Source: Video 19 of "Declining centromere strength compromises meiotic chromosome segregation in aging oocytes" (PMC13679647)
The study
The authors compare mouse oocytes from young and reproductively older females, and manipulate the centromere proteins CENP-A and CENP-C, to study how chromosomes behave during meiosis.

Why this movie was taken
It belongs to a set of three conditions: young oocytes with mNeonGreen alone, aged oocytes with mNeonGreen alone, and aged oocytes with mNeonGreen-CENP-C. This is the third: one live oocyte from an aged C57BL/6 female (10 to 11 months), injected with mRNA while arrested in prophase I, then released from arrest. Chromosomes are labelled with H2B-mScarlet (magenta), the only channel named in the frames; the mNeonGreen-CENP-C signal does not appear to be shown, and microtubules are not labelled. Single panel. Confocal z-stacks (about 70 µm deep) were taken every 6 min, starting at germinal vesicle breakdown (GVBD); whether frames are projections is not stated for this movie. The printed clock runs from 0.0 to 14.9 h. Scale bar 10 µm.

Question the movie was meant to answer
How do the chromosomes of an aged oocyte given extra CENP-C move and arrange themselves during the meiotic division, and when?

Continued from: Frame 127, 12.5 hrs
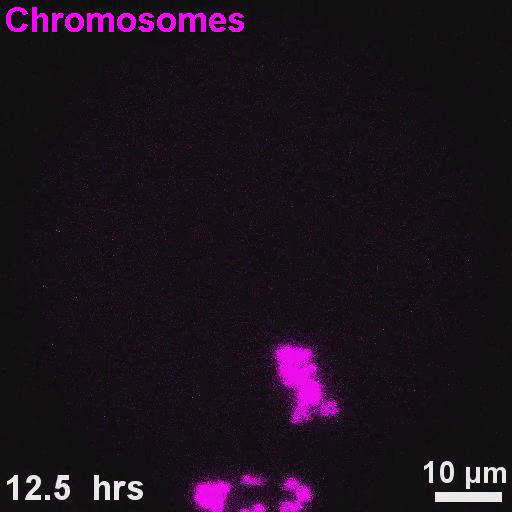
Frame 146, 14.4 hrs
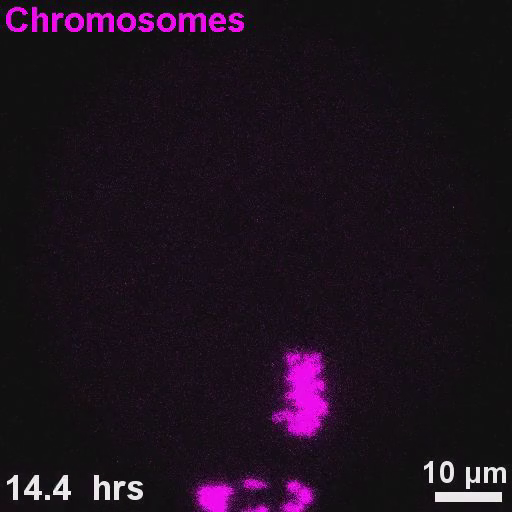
The oocyte appears to be holding metaphase II arrest: about 7.7 h after anaphase I began, its chromosomes remain in one band and sister chromatids have not parted into two sets. The forked end and its small body have joined the band by 12.6 h, so that body was not permanently lost from the plate. From 12.9 to 13.1 h the opposite end opens into several separate bodies, then closes by 13.3 to 13.5 h, consistent with attachments still adjusting or a rocking plate.

The band afterwards stays better packed, about 12 by 6 to 7 µm, with short projections on both flanks. Mouse chromosomes are telocentric, so many of these may be arms reaching out from centromeres held at the plate. One projection near the partner-set end becomes distinct by 14.1 h and reaches about 2 µm out at 14.4 h; it could be an arm, a misaligned chromosome or a chromatid.

The band swings sideways by 4 to 5 µm and back while the oocyte's outline stays still, ending only about 2 µm from where it began, so its spindle probably rocks beneath the cortex. The partner's pieces barely change, probably confined within the polar body.

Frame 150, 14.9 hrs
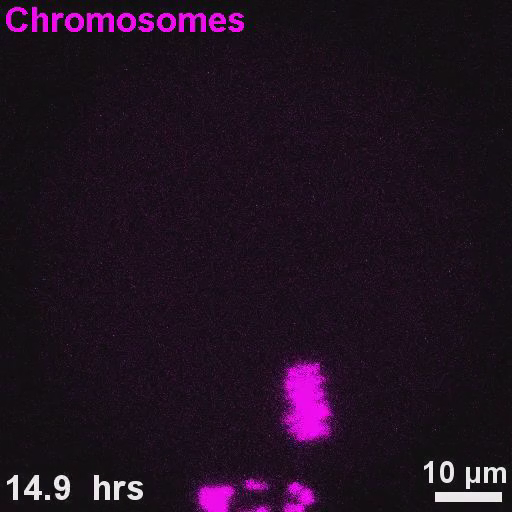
The oocyte is still holding metaphase II at the end of the movie, about 8.2 h after anaphase I began, with sister chromatids not parted into two sets. The projection seen at 14.4 h shortens by 14.5 h to about 1 µm, persists until just before the end, and is only a slight bump by 14.9 h. It was therefore not a chromosome lost from the plate, and an arm swinging in and out of view or a brief misalignment fits best. The band ends at about 12 by 6 to 7 µm, slightly shorter and smoother, after shifting roughly 1 µm toward the partner set.

Unbound H2B-mScarlet in the cytoplasm outlines a round cell nearly 70 µm wide. The band's centre lies about 22 µm from the cell's centre and 12 to 13 µm from its edge, with one end nearest the surface, and the unchanged partner pieces lie at or outside the rim beyond a narrowing of the outline. This supports an eccentric spindle beside an extruded polar body, though spindle and membrane are not directly visible. Correct chromosome number remains unproven, and any CENP-C benefit needs comparison with the mNeonGreen-alone oocytes.

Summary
The oocyte takes bivalents, homologs joined by crossovers and arm cohesin, through meiosis I, then holds sister pairs at metaphase II. From GVBD at 0.0 h, chromatin kept its nuclear layout briefly, then resolved into compact bodies that scattered to about 24 µm from 0.7 to 1.2 h. It drew into a band by 2.1 h, probably as a spindle grew. The band repeatedly loosened, regathered and turned until 6.6 h, as bivalents adjusted attachments or a belt-shaped group tilted. Unbound H2B-mScarlet faintly outlines the cell, and shows that from about 4 h the band also moved toward the cortex, its centre going from about 22 to 15 µm from the nearest visible edge.

Anaphase I appeared at 6.7 h, when homologs had split into two sets, probably because separase had cut arm cohesin. The sets were about 31 µm apart by 7.0 h, with no bridge or lasting laggard visible. The spindle first lay along the cortex with both sets near the surface; from 7.1 h one set swung about 30 µm back through the cytoplasm while its partner stayed at the rim, probably entering the polar body. The retained set loosened from 7.6 h without forming a nucleus and gathered into a metaphase II-like band by 9.5 h. Sisters remained unseparated at 14.9 h, consistent with Emi2-dependent arrest. The partner set broke into pieces at or outside the cell's rim.

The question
The movie answers partly. It shows the timing and movements well: a band from 2.1 h, still untidy at 6.4 h; homolog separation at 6.7 h; well-separated sets at 7.1 h; a loose second band at 9.8 h; and a tighter one at 14.9 h. This oocyte therefore completed chromosome segregation in anaphase I and reached a metaphase II-like state without a visibly stranded chromosome.

It cannot show whether extra CENP-C caused or improved any of this, because there is one oocyte and no visible CENP-C, kinetochores or microtubules. In the two companion movies, also one oocyte each, the young oocyte had a compact plate at 6.4 h, while the aged oocyte with mNeonGreen alone still had stray bodies at 6.8 h; both separated homologs between 6.4 and 7.1 h. This oocyte looks intermediate, but single cells cannot establish a rescue. Polar body extrusion is well supported by the cell outline; correct chromosome number remains unproven.

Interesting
1. Homologs separated within 6 min of a bivalent still jutting from the band. The spindle checkpoint of mouse oocytes responds weakly to a few misaligned chromosomes [PMC3898714], or an arm or tilt may mimic misalignment. Timing is certain, cause is not. Imaging kinetochores, Mad2 and securin together would test this.

2. A small body trailed at one end of the retained set, parting by about 1 µm at 7.3 h and rejoining by 7.5 h. It could be a weakly attached chromosome or a prematurely separated chromatid. I am fairly sure of the gap, unsure of its identity. Centromere-labelled imaging and metaphase II kinetochore counts would decide.

3. Both sets sat near the cortex at 6.9 to 7.0 h before one was drawn inward, so which set was discarded may have been settled late. In anaphase II such a swing comes from furrow contraction opposing cortical attraction, with a random outcome [PMC8448345]; for meiosis I the starting orientation is disputed [PMC6168559]. The swing is clear, its cause a guess. Membrane, actin and tubulin labels would test it.

